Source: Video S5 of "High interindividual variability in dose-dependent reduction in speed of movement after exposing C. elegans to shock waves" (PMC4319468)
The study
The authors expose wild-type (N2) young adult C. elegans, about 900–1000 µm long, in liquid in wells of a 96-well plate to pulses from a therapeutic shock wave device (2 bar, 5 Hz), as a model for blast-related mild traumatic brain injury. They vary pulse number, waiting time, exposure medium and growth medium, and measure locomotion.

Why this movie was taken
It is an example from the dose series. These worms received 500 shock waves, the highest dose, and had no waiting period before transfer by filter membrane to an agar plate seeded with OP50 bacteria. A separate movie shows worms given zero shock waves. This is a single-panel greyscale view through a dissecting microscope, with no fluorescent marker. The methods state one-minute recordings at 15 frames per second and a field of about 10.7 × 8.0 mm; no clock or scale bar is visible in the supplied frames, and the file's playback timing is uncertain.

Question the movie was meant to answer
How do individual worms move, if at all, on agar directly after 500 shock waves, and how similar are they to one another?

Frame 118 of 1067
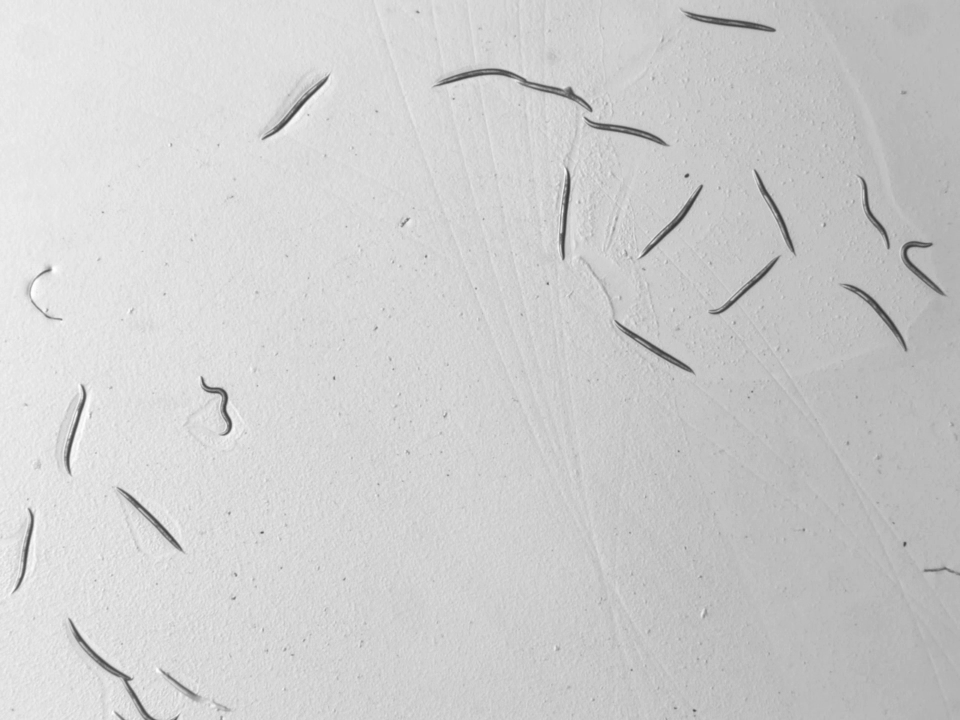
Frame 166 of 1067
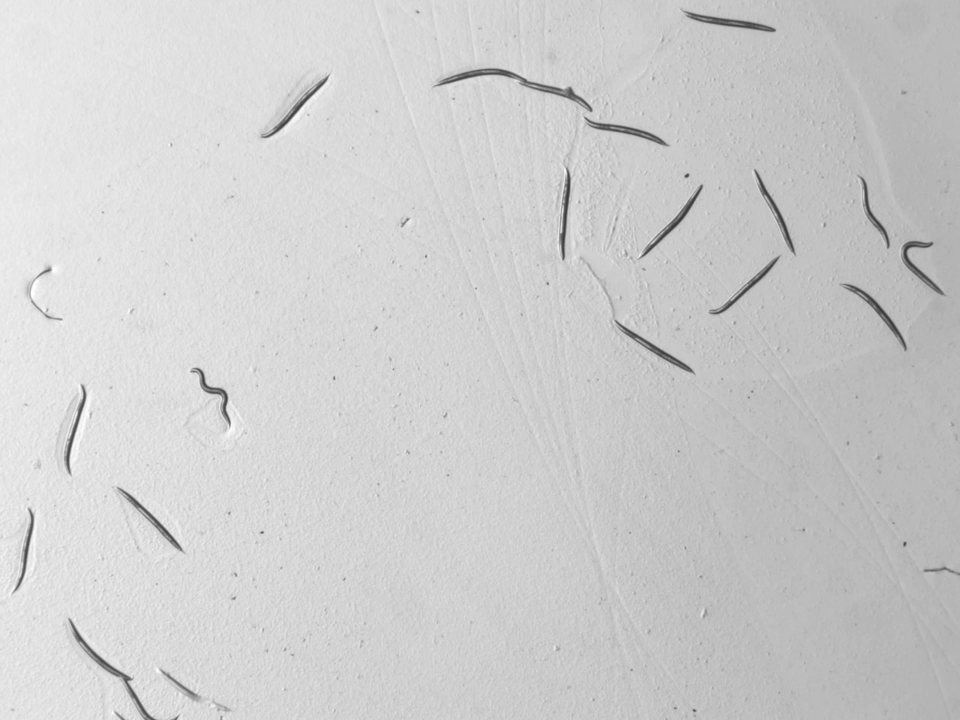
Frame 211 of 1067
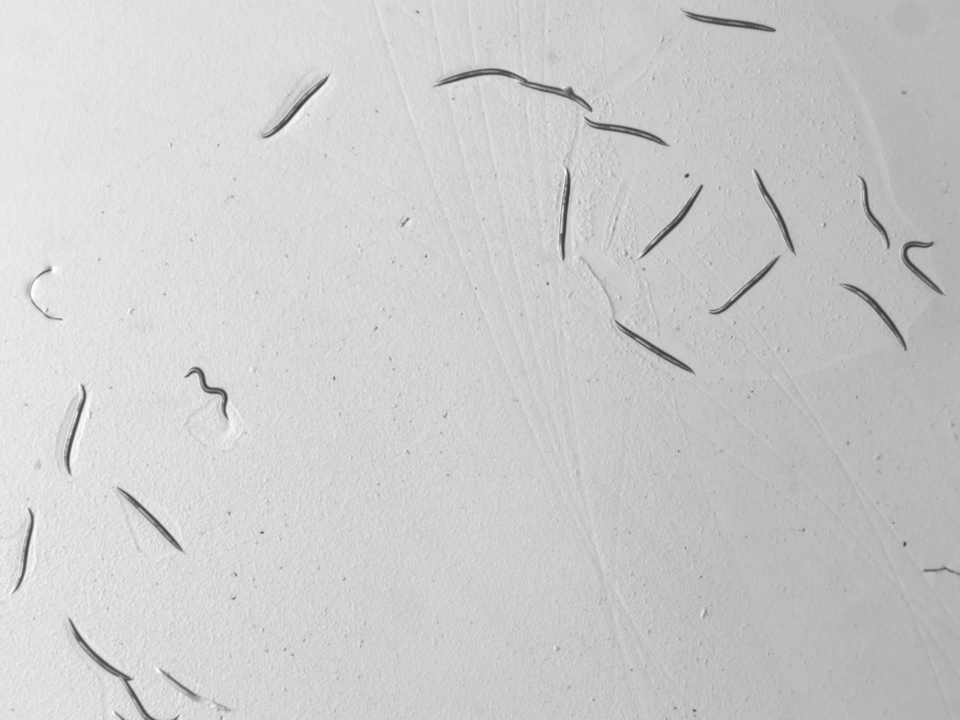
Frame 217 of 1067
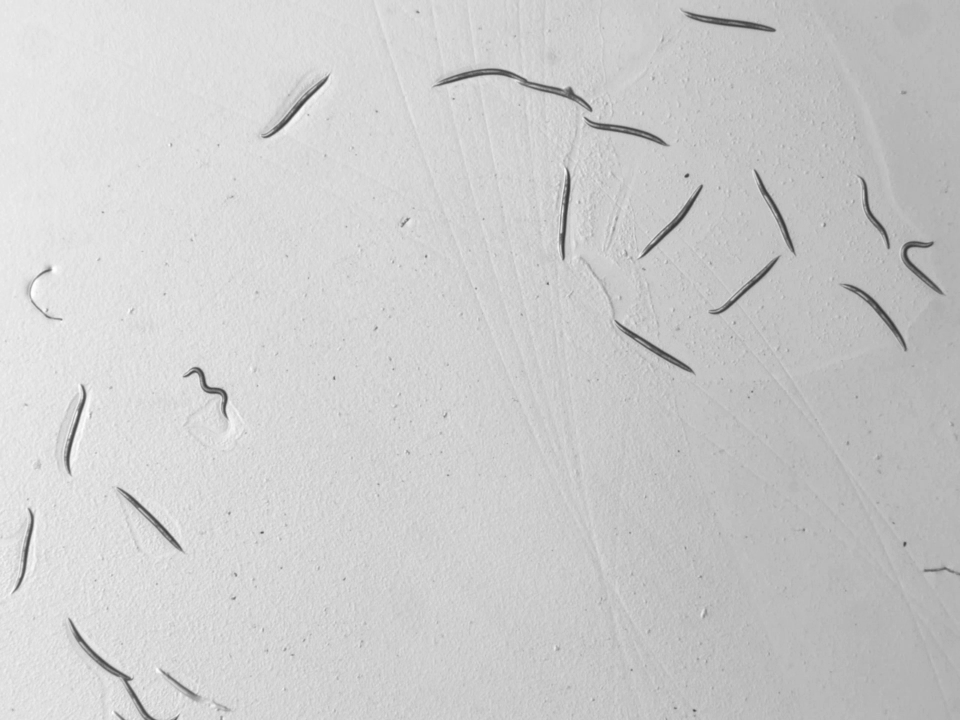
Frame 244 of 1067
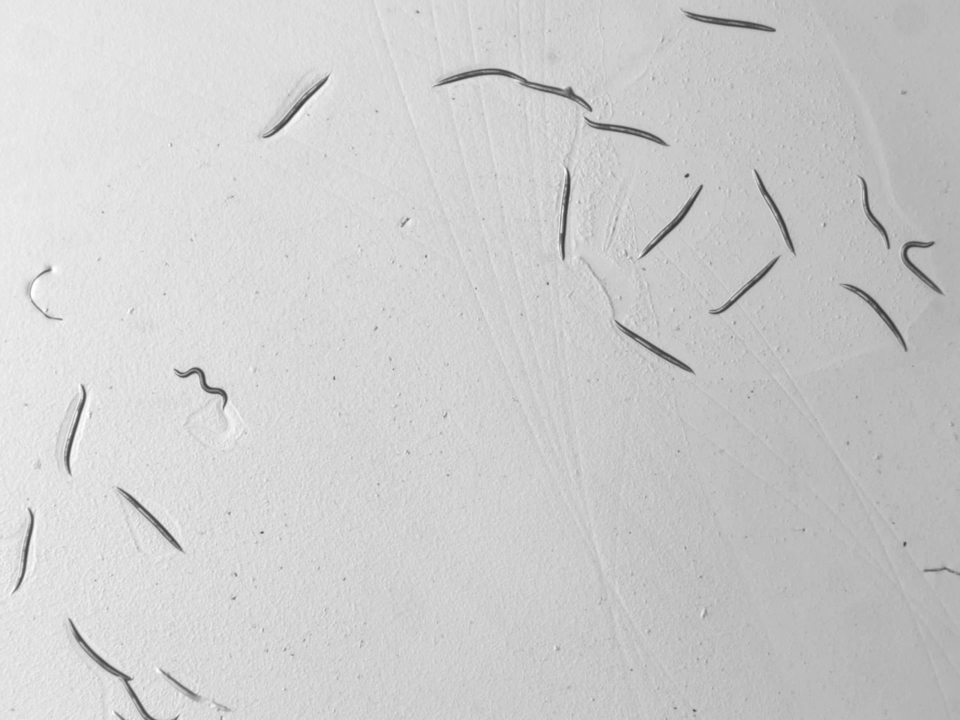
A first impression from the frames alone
Repeated curl and release at one tip never becomes a body wave. Seen: the same tip curls and relaxes many times, with brief flicks (before 118, around 311-350) and long holds (across 244, from about 500 to 600, and most of 875-1000). The rest of the body neither bends nor moves, and no clear swing to the opposite side was noted. Established: head muscles have their own motor neurons, and rearward passage of bends relies on stretch feedback and coupling along the nerve cord. Inference: excitation and relaxation work at this end, probably the head, but propagation into the body fails. The apparently one-sided curling suggests that an activating drive survives while its opposing half-cycle is weak.

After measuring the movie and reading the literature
Shock-paralysed worm keeps swinging only its nose
In 1 of 16 motionless worms filmed just after 500 shock waves, one end, probably the nose, kept bending and releasing strongly while the rest of the body lay still; the film does not show why the body is still.

What this film cannot tell should come first. The head is not resolved, the resting posture is unknown, and neither touch nor selective activation of neurons or muscle was tried. The cause of the still body is therefore untested.

What is seen is clear. Just after 500 shock waves, 16 still worms had ends that could be measured. In one of them, an isolated worm left of the transfer scratches, one end bends and releases strongly throughout. Three others exceed the noise threshold at one end, one modestly and two barely; twelve do not. The strong case is thus 1 of 16, not a general property of shocked worms.

The first reader's timing is confirmed. The tip switches between about 5 and 16-18 degrees, with long holds at frames 207-287, 501-603 and 875-1001 and shorter flicks between. The opposite end moves by only 0.06 px, against 2.10 px, and drift is 0.1 px or less. Bending is confined to about the front tenth. Further back, tiny shifts linked to the tip are detectable but are under a micrometre and mostly look like passive tugging. A slow creep of the body image below 0.6 px occurs early in the film. A slow, J-shaped neighbour shows a travelling bend by the same analysis, so a comparable bend would have been visible.

Sidedness is intermediate. The tip does cross to the opposite curvature, but by 0.43 px against 2.10 px. This opposite bend might be weak muscle action or simply the rest shape. A one-sided drive is not excluded, and neither is it shown.

Failed propagation is also not shown. A moving nose on a non-crawling worm would look the same, because nose movement does not normally need to pass down the body. The active part lies in front of the region where locomotor head oscillation has been analysed. Trunk muscle damage, stiffness or sticking to agar remain possible.

None of the three informative other movies contains a comparable worm, but none repeats this treatment. The source paper's Figures 2 to 5 plot midpoint speed or paralysed fraction, not head movement, and its midpoint rule would call this worm paralysed.

The nearest known result is head-mobile, body-immobile worms in stress-induced sleep, with the same warning about centroid tracking; ageing assays score a similar class. What remains new is a single example after shock waves. Its value is modest: a reason to score the head separately in such assays.

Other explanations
1) Locomotor rhythm made at the head but failing to propagate. For: tip bends, body does not. Against: movement is in the outermost 10%, in front of the 0.1-0.3 region analysed as head oscillation; irregular long holds; nose movement need not travel rearward (established knowledge). Needs neuron and muscle activation behind the head; cannot be run. About 0.2.

2) One-sided active drive, release by elastic recoil. For: swing mostly to one side; opposite bend only 0.43 px against 2.10; rest shape unknown, so the opposite bend may be the rest posture; relative angle never changes sign. Against: curvature does cross zero and an opposite hook is visible at 601, 667, 763. About 0.35. I earlier rejected this too strongly; it is not excluded and is compatible with the best explanation.

3) Trunk muscle damage, altered body mechanics or sticking to agar. A cause of body stillness, indistinguishable here. About 0.4 as a contributor.

4) Moving end is the tail. Against: blunter outline; in the J worm the pointed end trails. About 0.1.

5) Imaging artefact or a passing worm. Against: drift 0.1 px or less, quiet opposite tip, crawler's track does not reach it. About 0.01 for the main worm. The barely-above-threshold B and C signals are much less secure.

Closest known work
Nearest: PMC7252393 (opened in full). In stress-induced sleep, worms are scored as immobile, head mobile but body immobile, or both; most aptf-1 mutants moved only their heads, and centroid tracking may miss head movement. Same: head-only movement. Differs: sleep and mutants, no shock. Left as new: one example (1 of 16 still worms) right after shock waves, and its irregular multi-second holds.

PMC8963987 (opened by keyword): old worms with head movement but no body bending form a scored class.

PMC5780042 (opened by keyword): neck inhibition stops head waves passing the neck while the tail undulates; slow head undulation sometimes persists after cord cuts. Differs: targeted lesions, other regions kept moving.

PMC8560089 (opened by keyword): threshold-switching model of head oscillation at 0.1-0.3 body length; only a resemblance.

PMC6726767 (opened by keyword): ultrasound-paralysed straight worms. PMC12776109 and PMC6043530 (opened by keyword): later shock-wave studies. No head-only movement in the passages returned by keyword; these papers were not read in full.

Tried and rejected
First inspected a wrong candidate at x 118-183, y 487-551: still. Drift and passing-worm artefacts rejected for the main worm. A travelling bend behind 15% of the length was sought and not found, while the control J worm showed one. Strict one-sidedness is not right, since curvature crosses zero, but one-sided drive is no longer rejected. The released-state mean in a check could include failed early skeletons, so it was repeated without skeletons. Tip M has a large range (0.65 px) but lies beside a neighbour's tip and falls below threshold when high-passed; A drifts slowly. C was earlier dismissed because its raw ranges match at both ends (0.28 and 0.22); high-passed it is just above threshold at one end (0.071 against 0.036), so it is now listed as marginal. Literature searches found no direct match.

